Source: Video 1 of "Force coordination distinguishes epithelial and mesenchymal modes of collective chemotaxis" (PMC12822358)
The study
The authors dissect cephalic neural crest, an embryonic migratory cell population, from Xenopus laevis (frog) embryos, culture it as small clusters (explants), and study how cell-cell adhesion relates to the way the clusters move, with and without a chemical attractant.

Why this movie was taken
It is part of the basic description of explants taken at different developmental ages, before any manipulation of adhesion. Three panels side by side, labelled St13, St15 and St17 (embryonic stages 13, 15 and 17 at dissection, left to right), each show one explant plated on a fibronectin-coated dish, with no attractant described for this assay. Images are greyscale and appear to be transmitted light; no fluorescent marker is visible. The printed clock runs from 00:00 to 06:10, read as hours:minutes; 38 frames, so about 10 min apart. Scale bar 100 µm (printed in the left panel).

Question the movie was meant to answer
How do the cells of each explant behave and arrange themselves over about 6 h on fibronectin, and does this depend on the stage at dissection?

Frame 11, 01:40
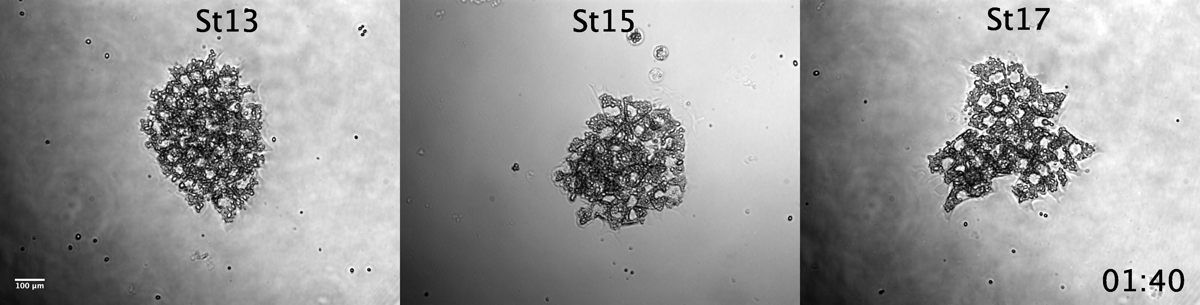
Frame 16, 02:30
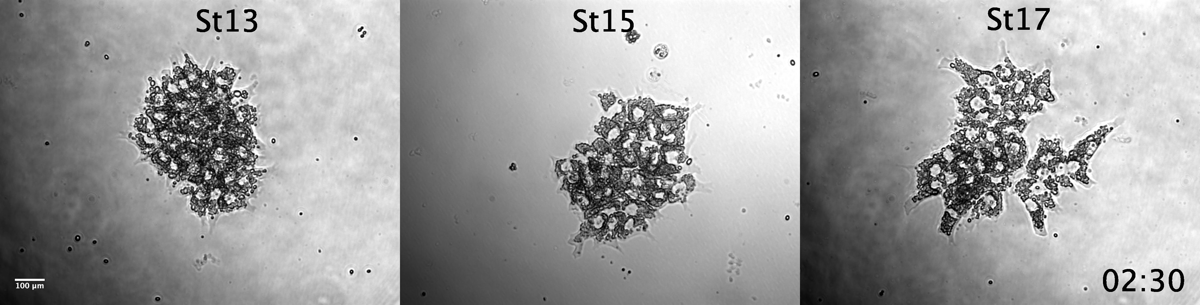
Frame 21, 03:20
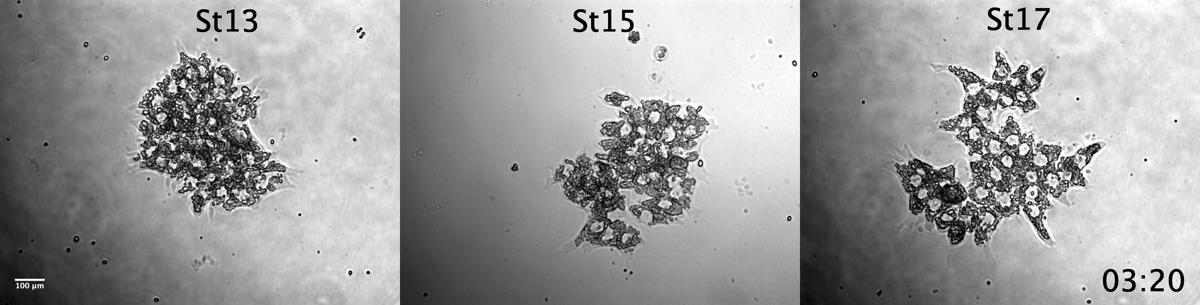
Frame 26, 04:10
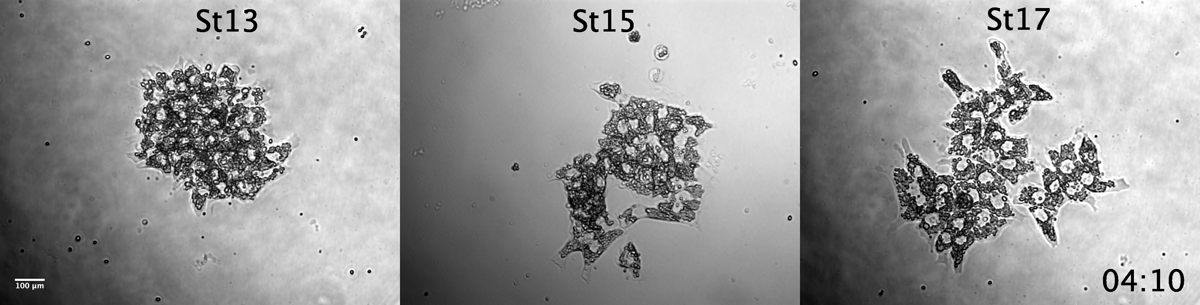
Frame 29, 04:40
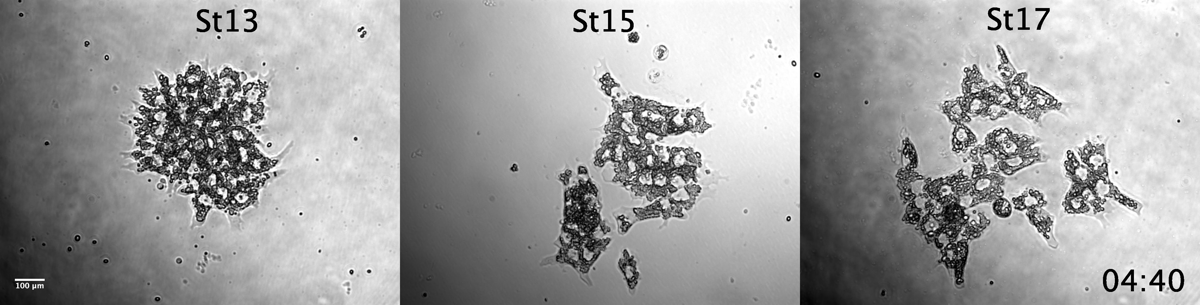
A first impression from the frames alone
Loosening may start at a shared developmental age, and the stage 13 movie may end just before that age. Frames: the stage 17 cluster pulls into lobes by 01:40 and opens clefts by 02:00-02:10. The stage 15 cluster shows comparable clefts by about 03:20, roughly 70-100 min later. Stage 13 cells stay joined to 06:10. Established knowledge: in standard Xenopus staging at about 23 °C, stages 15 and 17 are a little over an hour apart, and stages 13 and 17 about four hours. Inference: the stage 15 lag is close to its age difference, so explants may run an autonomous cohesion timer rather than hold a fixed stage-specific state. On that clock, stage 13 would loosen near or just after the last frame, so its cohesion could be incomplete ageing. The notes treat stage as a fixed property and never align the panels by age. With one explant per stage and unknown temperature and plating delay, the match could be chance.

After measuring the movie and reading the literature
Younger crest clusters loosen later; clock not shown
In this film of one cluster per age, the oldest frog neural crest cluster indents first, the middle one later and the youngest not at all in six hours, but the delay vanishes when separation is scored, and the paper's own 10-hour staining argues against a simple age clock running in the dish.

Neural crest begins as a cohesive, epithelium-like tissue and later breaks into migrating cells. The first reader noticed that in Video 1 the stage 17 explant loosens first, stage 15 later and stage 13 not at all, and asked whether a clock set by embryo age keeps running in the dish. The test that would decide this, replicated stage 13 explants without attractant filmed past 10 h beside timed siblings, cannot be made from these files.

The order is in the pixels, for one explant per stage. The outline becomes durably indented at 110-120 min in stage 17 and 210-230 min in stage 15; stage 13 stays compact (frames). But the lag depends on what is scored. It is 90-200 min for indentation at most cut-offs and absent for stable separation into pieces, which comes at 240 min in stage 15 and 230-280 min in stage 17.

A second stage 17 explant, in Video 2, indents 60-90 min later than its stage-mate in Video 1 at the same cut-off. It still precedes the stage 15 explant, clearly so at a stricter cut-off. So scatter is large relative to the lag, but two explants cannot show that it accounts for all of it. Stage 13 stays together to 6 h in 2 of 2 dispersion movies, and in Video 2 it is the smaller cluster, so size is not a sufficient reason.

The timer's main claim is that stage 13 would loosen just after filming stopped. At the lab's 19 C room temperature the predicted break falls after the end of both films (inference), so they are silent. The paper's staining is more useful: in 10 stage 13 clusters per time, E-cadherin is about 0.98, 0.89 and 0.84 at 0, 4 and 10 h, against about 0.75 and 0.44 in stage 15 and 17 explants. A clock at embryo speed should have brought it near the stage 17 value. This is protein, not cohesion. Video 3 shows stage 13 whole late on, but stage 17 also stays together there. In the nearest earlier study opened, the younger explants were still less dispersed at 500 min.

What is seen: a stage order that is, in essence, the paper's Fig S1. What is untested: why. A strict timer is unlikely. A slower maturation remains open, since E-cadherin falls slightly, stage 18 explants disperse in culture, and early explants may lack placodal signals needed for EMT.

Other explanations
1. Strict autonomous cohesion timer at embryo speed (about 7%). FOR: a 90-120 min cleft lag (one pair of explants) is close to the St15-St17 age gap, about 75 min at 23 C and perhaps 100 min at 19 C (inference); the 6 h movies cannot refute it, because the predicted St13 break is at or after their end. AGAINST: St13 E-cadherin at 10 h; no lag in separation; Scarpa 2015, premigratory (taken to be stage 15, inferred from Methods; n = 23) still less dispersed than migratory (stage 19; n = 10) at 500 min, although 'less efficiently' is not 'never'.

2. Slow maturation in culture, or stalling because early explants lose neighbour signals (about 15%, partly compatible with the best explanation). FOR: the slight E-cadherin fall; St13 moves to SDF1 only after 4 h; placodal MMP28, from about stage 14, is needed for crest EMT. AGAINST: untested in St13 explants; MMP28 knockdown left E-cadherin RNA unchanged.

3. Size or shape (about 15% as a contributor to Video 1 timing, overlapping the above). FOR: St13 is largest and St17 starts irregular. AGAINST: in Video 2 St13 is smaller than St17 (5,237 vs 6,391 px at the first frame) yet does not disperse; one explant each.

4. Plating delay: untestable, the interval from dissection to first frame is not given for dispersion films.

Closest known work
Nearest: PMC12822358 (source, opened): same graded dispersion and E-cadherin, and St13 E-cadherin over 10 h. Left as new: only the onset timing in one explant per stage, which does not establish a clock.
PMC4552721 Scarpa 2015 (opened): explants of stage 15 or 19, imaged 10 h; migratory disperse more at 500 min; E-cadherin blocks dispersion. Same stage dependence; no St13 and no onset times in the passages read.
PMC5536867 PDGF-A/N-cadherin (opened): stage 18 explants disperse in culture, analysed at 720 min, under tissue-autonomous PDGF control of N-cadherin. Supports explant-intrinsic EMT in late neurulae; no age alignment.
PMC10479893 MMP28 (opened): a placode signal needed for crest EMT, an alternative to a purely autonomous clock.
PMC9445888 Normal Table (opened passages): speed depends on temperature; stages 13-19 are hard to stage. Hours not found there.

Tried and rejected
- My earlier statement that scatter between two St17 explants is as large as the stage lag: narrowed. It is 60-90 of 90-120 min at cut-off 0.75, and 40-60 of 130-160 min at 0.70.
- Same solidity measure on Video 2 St13: crosses 0.85 at 2 of 3 thresholds and 0.80 at the loosest, never stably 0.75; lowest single smoothed value 0.74 at the loosest. It changes shape but does not break up by eye.
- Same measure on Video 3 St13: unusable. The window cut off the cluster as it moved and included a nearby clump; values are below 0.75 from 20 min for that reason. The eye shows it whole.
- Video 3 as a late dispersion test: weak, St17 also stays collective.
- Fragment count with the first, loose mask: bridges gaps; replaced by the tight mask.
- Delaunay areas in Video 2: St13 nuclei lost in late frames (20 to 11), not relied on.
- Literature searches for a crest timer or heterochronic explants gave no direct test.

